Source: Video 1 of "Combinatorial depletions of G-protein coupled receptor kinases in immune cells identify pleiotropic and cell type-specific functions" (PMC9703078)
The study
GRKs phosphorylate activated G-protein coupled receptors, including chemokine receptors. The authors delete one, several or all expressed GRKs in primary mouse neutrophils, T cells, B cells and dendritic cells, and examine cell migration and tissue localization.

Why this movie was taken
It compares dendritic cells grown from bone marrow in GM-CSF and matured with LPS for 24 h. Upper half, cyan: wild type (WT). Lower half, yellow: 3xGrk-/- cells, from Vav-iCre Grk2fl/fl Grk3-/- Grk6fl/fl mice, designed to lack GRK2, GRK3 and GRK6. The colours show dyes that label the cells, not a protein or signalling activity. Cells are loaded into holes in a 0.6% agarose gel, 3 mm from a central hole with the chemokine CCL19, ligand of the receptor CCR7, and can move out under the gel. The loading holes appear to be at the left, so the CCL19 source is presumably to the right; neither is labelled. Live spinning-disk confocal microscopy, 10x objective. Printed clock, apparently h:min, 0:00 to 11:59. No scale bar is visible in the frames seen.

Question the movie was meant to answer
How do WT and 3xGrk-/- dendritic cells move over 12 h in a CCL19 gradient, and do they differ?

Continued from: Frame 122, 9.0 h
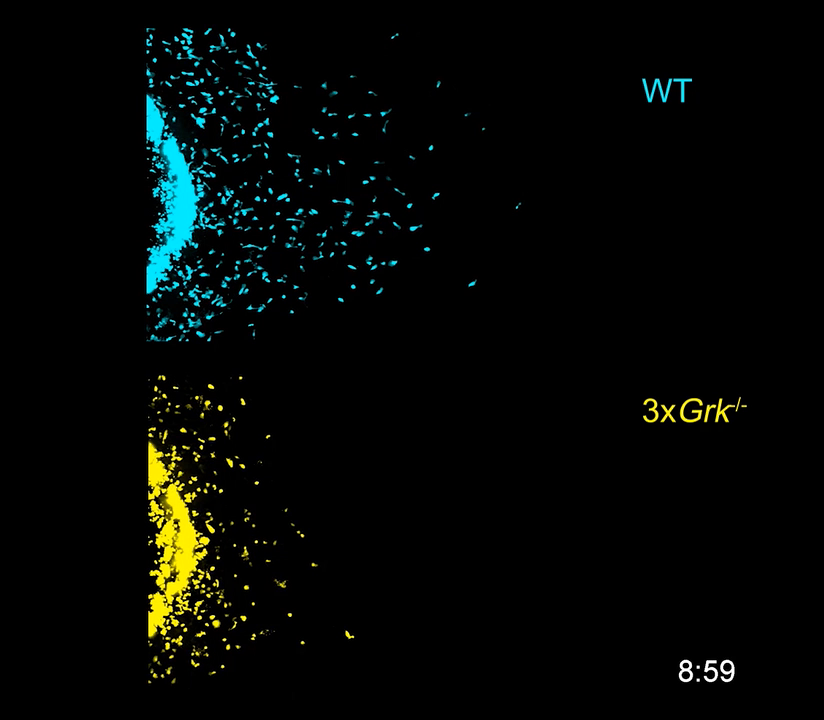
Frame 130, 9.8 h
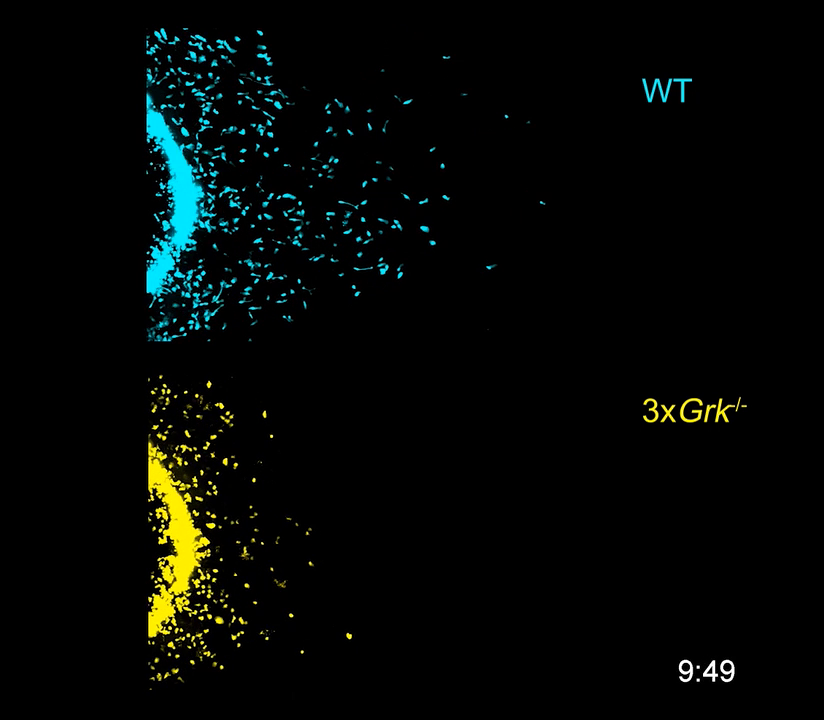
WT dendritic cells keep climbing the presumed CCL19 gradient, and the followers are catching up with the leader. The leader advances unevenly, pausing at 9:19-9:29. Two neighbours on its upper side gain nearly twice as much, one throughout and the other stopping after 9:39. The uppermost scout makes the largest gain of all, and both it and the lowest scout angle inward. That convergence fits cells steering toward a localized source opposite the hole, so gradient sensing probably guides them more than random persistence does, though these are few tracks. Central-tip cells gain less than half the leader's advance, and one long, stretched cell behind them hardly moves, so elongation alone does not mean travel.

The leading mutant becomes compact and gains nothing, while those behind it mostly shift sideways or slightly back. One upper-flank mutant, if tracked correctly, advances about as far as the WT leader. Effective movement thus remains possible without the three GRKs, but rarely becomes a front advance, probably because CCR7 signalling stays uncurbed and polarity is hard to sustain.

Inside the hole, both packed populations gather into a solid band along the rim as its inner part clears, fastest for WT. Mutants may therefore still sense the cue, unless the whole mass is being carried.

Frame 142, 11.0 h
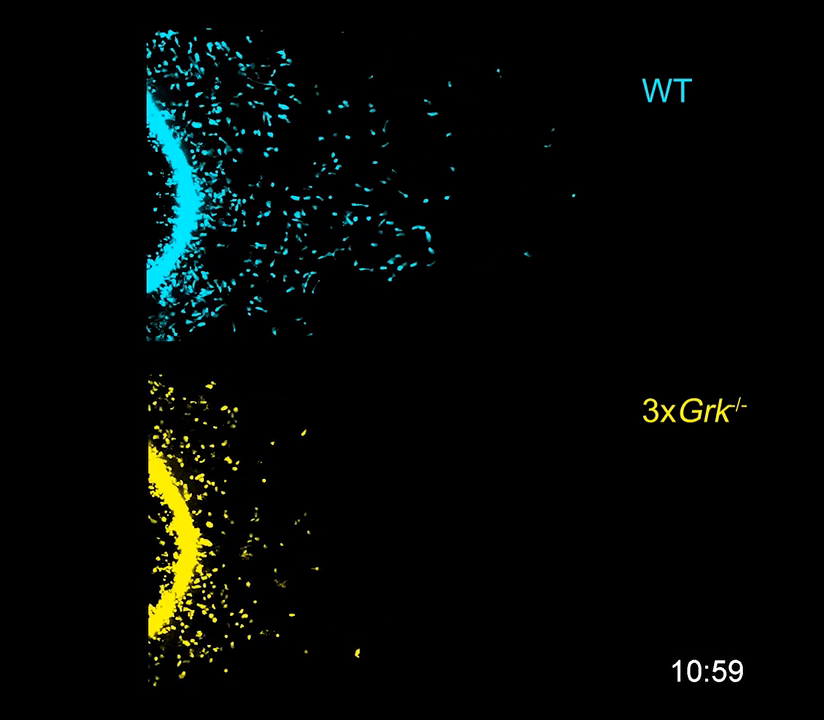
WT dendritic cells keep climbing the presumed CCL19 gradient, but pauses shift between them. The leader advances until about 10:29, then holds. The uppermost scout again gains most and, like the lowest, angles inward, supporting steering toward a localized source. Of the two scouts near the leader, one stalls or slips back until about 10:19, then both climb side by side.

Central-tip WT cells barely advance, and lower-flank cells catch up, bunching beside one long, curved cell. Cell contact or locally depleted CCL19 might cause this pause; neither is measured.

The leading mutant moves about twice as far sideways as forward. The upper-flank mutant, however, gains slightly more than the WT leader, prolonging its earlier advance. Long runs by mutants are rare, not absent. Most other mutants ahead of the hole gain little, and at the same distance they step little more than half as far as WT cells, so without the three GRKs sustained, fast crawling is probably less reliable.

The packed cells of both genotypes complete their move to the hole's rim, leaving its inner part nearly empty of WT cells and only sparsely occupied by mutants.

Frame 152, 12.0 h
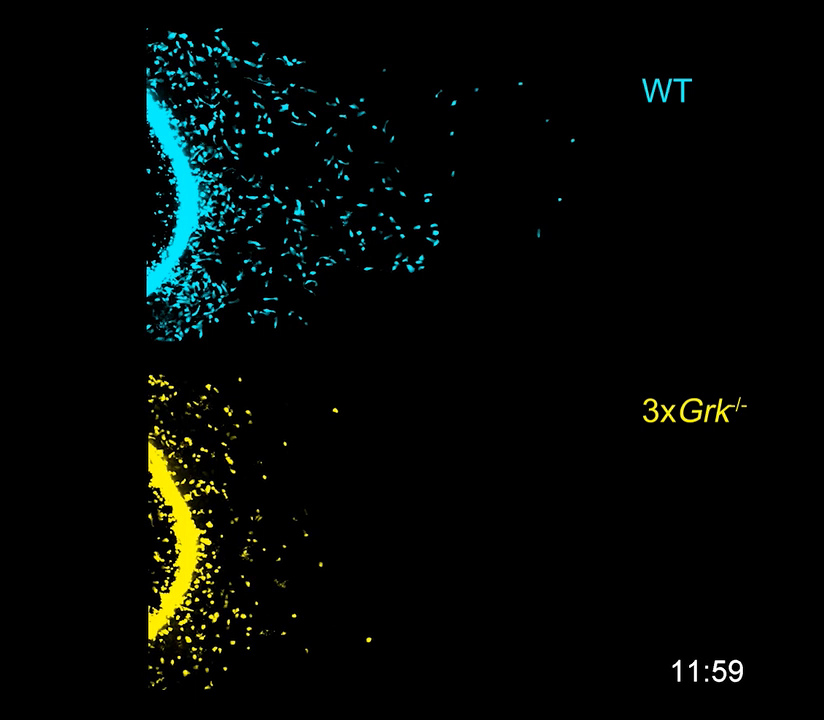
WT dendritic cells end the movie still climbing the presumed CCL19 gradient, with another change of leader. The old leader backs up from about 11:19, while one of the pair behind it climbs past until about 11:39, then holds. Its partner advances to about 11:29 and then apparently drops back. The uppermost scout gains nearly as much as the new leader, and the lowest now moves mostly inward. Central-tip cells again gain little.

The upper-flank mutant moves further than any WT scout I can follow, steadily forward but also outward, where WT scouts have turned inward. The leading mutant advances modestly and turns inward; most others ahead of the hole hardly progress. Lacking the three GRKs therefore does not cap an individual cell's speed or persistence, but the typical mutant is still slower, by about a third against WT cells equally far from the hole. WT cells have slowed too, so the gap is narrower than it was early on.

After 12 h, the furthest WT cells are about twice as far from the hole as the furthest mutant, and their dense fringe is far deeper. GRKs probably make sustained, efficient crawling reliable across the population by curbing CCR7, though receptor signalling was not imaged.

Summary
Mature dendritic cells read CCL19 through CCR7, which through Gi is known to orient actin assembly and so crawling under agarose. GRKs phosphorylate ligand-bound CCR7, recruiting arrestins that limit its signalling. At 0:00 both populations sit clumped in the loading hole. By 1:20 both have entered the gel and their furthest cells are level. WT cells pull ahead by 2:30. From then on they form a broad, deepening fringe of often elongated cells, led by scouts that pause, turn and swap places while the population keeps climbing. Most emerged mutants stay compact, take shorter steps and advance little. Their dense fringe gains little from 4:40 to 11:59, though the leader creeps on and one upper-flank mutant makes a long late run. From about 8:00 the packed cells of both genotypes clear the inner hole and gather along its rim, the WT cells faster. GRKs probably help cells sustain fast, directed crawling, but the movie shows movement, not receptor signalling.

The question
The movie answers this largely. The genotypes clearly differ: the fronts are level at 1:20 and diverging by 2:30, and the furthest WT cells are about twice as far from the hole's edge as the furthest mutant at 4:40, 8:59 and 11:59. The mutants leave the hole as readily and can crawl, so motility is reduced rather than lost. At equal distance from the hole, mutants cover roughly 40-80% of a WT cell's ground per ten minutes in every interval, so they are slower. Their steps are also less often forward, most clearly from about 2:30 to 6:00; later, near the hole, this difference fades as WT direction also loosens. Slower crawling and weaker alignment therefore both contribute. The mechanism at CCR7 is untested: loss of GRK3 alone was reported to enhance dendritic cell migration toward CCL19 (cited in PMC13590099), so releasing the brake does not simply predict slowing. There is no control without CCL19, and each genotype is one population in one hole. The corrupted frame between 6:19 and 6:39 cannot be used, and the title card says BMDMs although the cells are described as dendritic cells.

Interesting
1. Both genotypes change from scattered clumps to a dense band at the hole's visible rim, starting near 8:00 and nearly complete by 11:00. Mutants may sense the cue yet fail to cross the gel efficiently, or the whole mass may be carried there passively. The band is clear, but its cause, and any dye crossover in the pack, is uncertain. Test with single-genotype wells, uniform or no CCL19, and softer agarose.

2. One upper-flank mutant makes a sustained late run, from about 9:00 to 11:59, well ahead of its neighbours. It may have escaped Cre deletion, or GRK loss may make crawling unreliable rather than impossible. The run is fairly certain, its cause a guess. Test by recovering far-migrating mutants and measuring GRK2 and GRK6.

3. Some cells of both genotypes stop for good. One early WT leader halts at 3:50 and another WT scout shortly before; neither moves again up to 11:59. Several mutant objects, some ragged, also stay put from about 4:00. They may be dying, firmly adherent, or debris; the WT leader was certainly a crawling cell first. Counting them lowers apparent speed, but mutants remain slower when they are left out. Test with a viability dye and adhesion blockade.

